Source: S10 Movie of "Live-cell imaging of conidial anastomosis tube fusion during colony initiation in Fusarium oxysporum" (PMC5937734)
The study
The authors work out culture conditions in which young germlings of the fungus Fusarium oxysporum, grown from microconidia (small asexual spores), join through thin protrusions called conidial anastomosis tubes (CATs). They film the process using fluorescent proteins and dyes.

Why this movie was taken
It belongs to the part on cell contents in germlings joined by CATs. Two strains with labelled nuclei were mixed: one expresses histone H1-GFP (green nuclei), the other H1-mCherry (red nuclei). The caption calls both red, but the matching figure legend gives GFP as green. Single panel: confocal overlay of green, red and brightfield channels. Germlings were in 1% potato dextrose broth with 25 mM NaNO3 at room temperature. One image every 5 min, stated to cover 2 h 15 min; a clock is printed, starting at 0. The last frame is black with an invalid negative clock reading, so it should not be read as data. Printed scale bar 50 µm.

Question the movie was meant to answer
How do the green and red nuclei behave over time in these germlings, and where is each one found?

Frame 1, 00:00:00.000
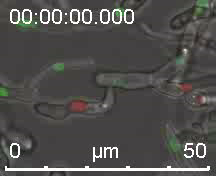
Germlings of *Fusarium oxysporum*, each grown from a microconidium that usually starts with one nucleus, are meeting and appear to be joining into a shared network. In this and other filamentous fungi, conidial anastomosis tubes grow toward a partner, adhere, dissolve the walls between them and merge plasma membranes, so cytoplasm and organelles can mix. Nuclei may then be pulled through by microtubule motors or carried by cytoplasmic flow. Histone H1 binds chromatin, so H1-GFP and H1-mCherry mark which parent each nucleus came from, and the mixed strains can show whether nuclei cross, coexist, divide or are lost.

At time zero, a short, narrow tube from a germling holding one large H1-mCherry nucleus bends sharply and meets the side of a wider hypha containing a faint H1-GFP nucleus, so this is probably a CAT bridge between unlike strains. Contact is visible, but an open pore is not proven, and each nucleus still lies on its own side of the junction. Nearby, a slender curved hypha carries an H1-GFP nucleus behind its tip, which ends free, close to the wider hypha's blunt end. The faint H1-GFP signal could reflect low expression, a nucleus out of focus, or chromatin already being lost; later frames must separate these.

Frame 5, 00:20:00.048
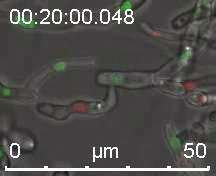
The two nuclei at the probable CAT bridge hold their positions for these 20 minutes: the H1-mCherry nucleus stays in its germling and the H1-GFP nucleus stays in the wider hypha, beside the bridge mouth. Neither enters the tube, so contact alone has not set off nuclear transfer. The pore may still be closed, or it may be open while the nuclei remain anchored, probably by microtubules; histone labels cannot tell these apart.

The faint H1-GFP nucleus looks more compact and distinct from 15 minutes, which weakens the idea that its chromatin is being lost. Other H1-GFP nuclei sharpen too, so focus or video compression may contribute. A bright granule in the mCherry germling shifts slightly back toward its nucleus, so the cytoplasm still moves locally.

The slender hypha's tip and the wider hypha's blunt end show no clear growth. An H1-mCherry nucleus appears in another thin hypha only at 20 minutes; it may have migrated in or come into focus.

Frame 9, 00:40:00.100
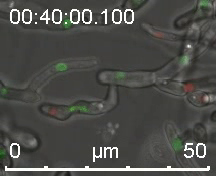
The bridge is now open: an H1-GFP nucleus has entered the mCherry germling, apparently after dividing in the wider hypha. That nucleus turns diffuse at 30 minutes, and at 35 its chromatin forms two masses, one at the bridge mouth and one farther along the hypha, as expected of separating mitotic daughters. By 40 minutes one stays in the hypha, while a stretched H1-GFP body nearly 6 µm long lies in the germling. It also carries a weak mCherry signal, which unfused H1-GFP nuclei lack, so it is probably already taking up H1-mCherry from the shared cytoplasm.

The passage falls between images, so the daughter covered roughly 14 µm in about 5 minutes. Its drawn-out shape suggests pulling by microtubule motors, squeezing, or flow. In *Verticillium dahliae* too, a daughter crosses the CAT soon after mitosis [PMC8139932]. The resident H1-mCherry nucleus dims by more than half at 35 minutes, then reappears small near the far end, about 6 µm away, so it was probably displaced. Focus, chromatin loss or release of H1 in its own mitosis could explain the dimming. Earlier work in *F. oxysporum* describes mitosis, one-way migration, then degradation of the resident nucleus, not yet shown here.

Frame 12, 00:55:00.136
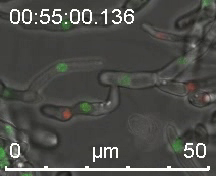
The fused germling now holds two nuclei of different origin, and they have begun to share histone. The incoming H1-GFP nucleus is compact again by 45 minutes and rounded by 55, so its stretching was transient, as expected once pulling or squeezing ends. A weak mCherry signal sits on it, and the resident gains a weaker GFP signal, while nuclei in unfused cells gain neither. In *Aspergillus nidulans*, H1 passes between nuclei of one compartment, often around mitosis [PMC6095493], so labelled H1 probably travels through the cytoplasm here too. The newcomer stays just inside the germling body, probably anchored on microtubules. Its presumed sister remains in the wider hypha and becomes broader and paler, consistent with chromatin relaxing into interphase.

The resident H1-mCherry nucleus brightens by 45 minutes, shifts about 3 µm toward the newcomer, then stays beside the germling's constriction. This recovery weakens chromatin loss as the reason for its dimming. Yet it now covers less than half its former area, so compaction or an unseen division is possible; no second mCherry nucleus appears. Bright granules reposition toward the bridge, but no nucleus travels back.

The slender hypha's tip extends roughly 1 µm, mostly after 45 minutes.

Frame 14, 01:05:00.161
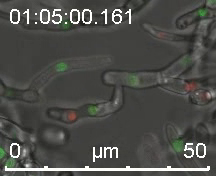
The fused germling keeps both nuclei intact as separate bodies, about 25 minutes after the H1-GFP nucleus entered. The resident H1-mCherry nucleus stays round and bright beside the constriction, so degradation still has not begun visibly. A pale, rounded compartment becomes clearer at the germling's far end, possibly a vacuole; in *F. oxysporum*, autophagy is known to remove nuclei after fusion, but nothing here shows it acting on this one. The pair drifts together by about 1.5 to 2 µm, part of it movement of the whole cell, and stays about 5 µm apart, so most nuclear displacement is passive. The presumed sister nucleus, however, moves about 1 µm from the bridge mouth toward the septum, then holds, making a second transfer look less imminent.

The slender hypha's tip extends over 2 µm, faster in the second five minutes, while its nucleus stays behind. It runs alongside the blunt end without turning toward it, which suggests ordinary polar growth more than CAT homing.

Elsewhere, a compact H1-GFP nucleus appears in a short branch by 65 minutes, with signal persisting farther back: migration or division could explain it.

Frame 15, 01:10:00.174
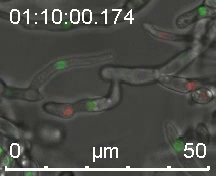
The wider hypha's compartment beside the bridge loses its visible H1-GFP nucleus within five minutes, while the sister already inside the germling stays compact and bright. Other H1-GFP nuclei also keep their signal, so general bleaching cannot explain the loss. The nucleus is in neither the bridge nor the germling, which argues against a second transfer so far. A faint H1-GFP body lies beyond the septum, but it was there before and is no clear arrival. The nucleus may have left the focal plane, since the hypha and its fused partner shifted together by about 1 µm and their outlines changed. Chromatin degradation or dispersal before another mitosis is also possible; later frames must decide.

Inside the germling, the H1-mCherry and H1-GFP nuclei ride along with the cell and remain separate, with no clear loss of the resident. The pale compartment at the far end is now less distinct, so its reading as a vacuole stays uncertain.

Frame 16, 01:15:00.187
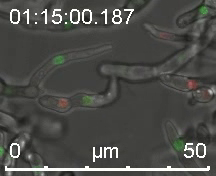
The fused germling and its neighbours change position while their nuclei stay put inside them. The germling swings about 2 µm around its bridge and both nuclei ride along, still about 6 µm apart and at the same distance from the cell's far end. This is passive movement of the whole cell, possibly pushed by growing neighbours or drifting in the medium, and it fits nuclei that remain anchored after transfer. The H1-mCherry and H1-GFP nuclei look slightly paler, but the cell outline also changes focus, so this is not evidence of degradation.

The wider hypha's compartment still shows no H1-GFP nucleus and none has appeared in the bridge, so the loss is more than a one-image flicker. Degradation gains some support, but a nucleus lying out of focus remains possible.

The slender hypha also swings sideways by about 2 µm without clear lengthening. The germling's far end now lies almost against that hypha's parent cell, but nothing shows a second fusion.

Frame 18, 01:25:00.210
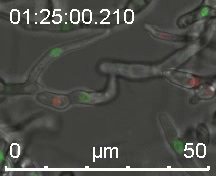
The fused germling's resident H1-mCherry nucleus now moves independently of the cell, after a long spell of riding along passively. The two nuclei stay about 6 µm apart until 80 minutes, then separate to about 7 µm by 85 as the mCherry nucleus retreats about 1 µm from the constriction toward the far end. Microtubule motors, flow or pressure from an enlarging organelle could move it. A rounded compartment, possibly a vacuole, appears on the side it vacated. The thin mCherry trace there lies where the nucleus's edge had been and is probably left over from image coding, so it is not evidence of nuclear breakdown; the main nucleus remains compact. The two nuclei still carry a little of each other's label.

The wider hypha still shows no H1-GFP nucleus beside the bridge, and the faint body beyond its septum also fades. The newcomer has dimmed by about a quarter since 65 minutes, so a shared change such as focus or bleaching contributes, and degradation is not established.

A separate H1-GFP germling extends its tip about 2.5 µm, mostly after 80 minutes, while its nucleus stays behind. The slender hypha mainly swings, nearing another hypha without visible fusion.

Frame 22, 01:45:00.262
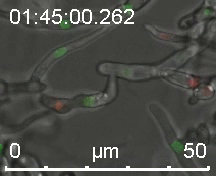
The wider hypha has probably kept its own H1-GFP nucleus all along. A faint but distinct nucleus is back at 100 minutes, about 4 µm from the bridge mouth, and persists at 105. A nucleus rising back into focus fits better than degradation, especially as H1-GFP nuclei elsewhere brighten too. Re-entry from deeper in the hypha or reassembly after mitosis is less likely, since neither is seen.

The fused germling still holds both nuclei, now slightly over 7 µm apart, the H1-GFP one having edged toward the bridge. Bright granules, possibly lipid droplets or vesicles, gather between it and the bridge bend. The H1-mCherry nucleus stays compact, with no sign of breakdown.

The germling may be gaining neighbours. A narrow hypha advances, or comes into focus, until its end meets the germling's flank near the mCherry nucleus at about 100 minutes; growth over or under the cell is also possible. A pointed projection appears on the slender hypha's parent cell, near the germling's far end; it may be a new outgrowth or a wall newly in focus.

The separate H1-GFP germling extends its tip about 3.5 µm, mostly after 95 minutes, leaving its nucleus behind.

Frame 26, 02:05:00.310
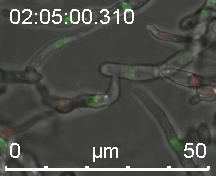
The fused germling still holds both parental nuclei 85 minutes after transfer, about 7 to 7.5 µm apart. The H1-mCherry resident looks paler, but a neighbouring mCherry nucleus dulls too, so nuclear degradation is not established. The wider hypha's H1-GFP nucleus stays visible throughout, supporting the focus explanation for its disappearance. It now shows a faint mCherry signal, as the newcomer does, which suggests that H1-mCherry also passed back through the bridge.

The germling is probably gaining another partner. Between 1:50 and 1:55 its far end draws out into a narrow tube that meets the slender hypha's parent cell beside the pointed projection. The two cells then move about 1 to 2 µm apart and the link persists, which favours real attachment, probably by another CAT. No nucleus crosses, so an open pore is unproven. Meanwhile, the slender hypha's H1-GFP nucleus stretches from about 3 to 5 µm, perhaps under motor pull or confinement.

The separate H1-GFP germling extends about 5.5 µm, faster after 1:50, while its nucleus barely moves. Its tip comes within about 2 µm of the wider hypha; homing and ordinary polar growth both fit. An elongated H1-mCherry nucleus appears from 1:55 in the narrow hypha that touches the germling's flank, probably by migration.

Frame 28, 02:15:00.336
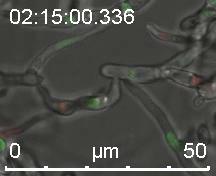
The separate H1-GFP germling has probably reached the wider hypha, setting up another possible fusion site. Its tip extends about 4 µm at a fairly steady rate and meets the hypha's flank beside the existing bridge by 2:15. The last stretch veers toward the bridge mouth, so CAT homing gains support over straight polar growth, though the tip could be crossing at another depth. An open pore is unproven, and because both partners carry H1-GFP, the label could not show whose nucleus had crossed. The germling's nucleus stretches and follows by 1 to 1.5 µm, probably pulled by motors, but remains far behind.

The fused germling keeps its H1-GFP and H1-mCherry nuclei nearly 8 µm apart, 95 minutes after transfer, each with a trace of the other's label. No degradation is established, and no nucleus uses its probable connection at the far end. In the narrow hypha touching its flank, the H1-mCherry nucleus elongates, its leading end advancing about 1 µm toward the germling without reaching it. The film therefore ends with nuclei of both strains coexisting in one compartment.

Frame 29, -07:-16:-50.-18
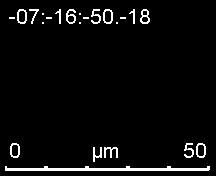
The germlings give no biological information here: the image is blank and its clock invalid, so the loss of every nucleus and cell outline at once is a recording fault, not chromatin breakdown or lysis. The last usable evidence is at 2 h 15 min.

At that point the fused germling was heterokaryotic, holding its resident H1-mCherry nucleus and an H1-GFP nucleus that entered through the CAT between 35 and 40 minutes, apparently after mitosis in the wider hypha. Nuclear transfer was one-way in what was filmed, and the presumed sister H1-GFP nucleus stayed behind. The histone labels, however, mixed weakly in both directions, so a trace of the second label is not proof of a nuclear hybrid. Earlier work in *F. oxysporum* reports that the resident nucleus is degraded after such a migration, but here it persisted, if paler, for at least 95 minutes. In *Verticillium dahliae*, degradation begins 10 minutes to 3 hours after transfer and is not always seen [PMC8139932], so it may come later or may not occur in this pair. Whether the later contacts opened also remains unknown.

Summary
*Fusarium oxysporum* germlings join through CATs, whose walls and membranes open so that nuclei of different parents can share a cell. H1-GFP and H1-mCherry bind chromatin and mark each nucleus's origin, though H1 can also pass between nuclei that share cytoplasm. At 0 min a bridge already links an mCherry germling to a wider H1-GFP hypha, but no nucleus crosses for 35 minutes. The hypha's nucleus then appears to divide (30-35 min). By 40 min one presumed daughter lies stretched inside the germling while its sister stays behind, so the pore was open by then, and motors, flow or squeezing could have carried it. The newcomer is rounded by 55 min. The two nuclei then coexist to 135 min, about 5 µm apart at first and nearly 8 µm at the end, mostly riding along passively as the germling swings. Each acquires a weak trace of the other's histone. The sister disappears at 70 min and a nucleus reappears in its place at 100 min, probably after leaving focus. Late on, the germling probably contacts a second partner at its far end, a narrow mCherry hypha touches its flank, and another H1-GFP germling grows up to the wider hypha. None of these contacts is shown to be open.

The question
The movie answers this partly. Location is clear: both parental nuclei start in separate cells (0 min), and an H1-GFP nucleus is inside the mCherry germling at 40 min, compact beside the resident at 55 min. The two are still distinct bodies at 75, 105 and 135 min. The wider hypha keeps an H1-GFP nucleus, apart from the 70-100 min gap, and no mCherry nucleus is seen entering it. Nuclear transfer was therefore one-way in this pair, while histone appears to have moved both ways. How the nucleus crossed is unclear, because passage fell between the 35 and 40 min images, and mitosis is inferred from few frames. Mitosis followed within minutes by passage of one daughter is what happens in *Verticillium dahliae* CATs [PMC8139932]. The resident's eventual fate is unresolved. The final black frame adds nothing.

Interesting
1. The parental nuclei share label. The newcomer carries a weak mCherry signal from 40 min and the resident a weaker GFP signal from about 45 min, both above the cytoplasm between them and absent from nuclei in unfused cells. From 100 min the sister in the wider hypha also shows faint mCherry, which suggests H1 passed back through the bridge. H1 exchanges between nuclei in *Aspergillus nidulans*, coinciding with mitosis [PMC6095493]; import of newly made H1 would look the same. Confidence is moderate to high for the newcomer and lower for the resident and sister, because the signals are weak in a compressed overlay. Raw two-channel data and photoconversion of H1 in one nucleus would test this.

2. The resident H1-mCherry nucleus loses more than half its signal at 35 min, around the time the H1-GFP nucleus divides, and recovers most of it by 45 min, but its area stays smaller, about 6 µm² at 30 min against roughly 2.5 µm² at 50-60 min. This could be compaction, crowding, a mitosis with an unseen daughter, or early breakdown. Confidence is low, since focus and image sharpness also change. Z-stacks with a nuclear-envelope marker, comparing unfused germlings and autophagy mutants, could separate these.

3. An already fused compartment may remain open to new partners: another germling's tip veers toward the existing bridge by 135 min, and the heterokaryotic germling draws out a narrow tube from its far end that stays joined to a second cell as the two move apart. Confidence is low to moderate, because crossing at another depth is possible. Z-stacks and photoactivated cytoplasmic protein would show whether the contacts open; in another movie from this study, cytoplasmic GFP filled most of its fused partner within 1-2 min.

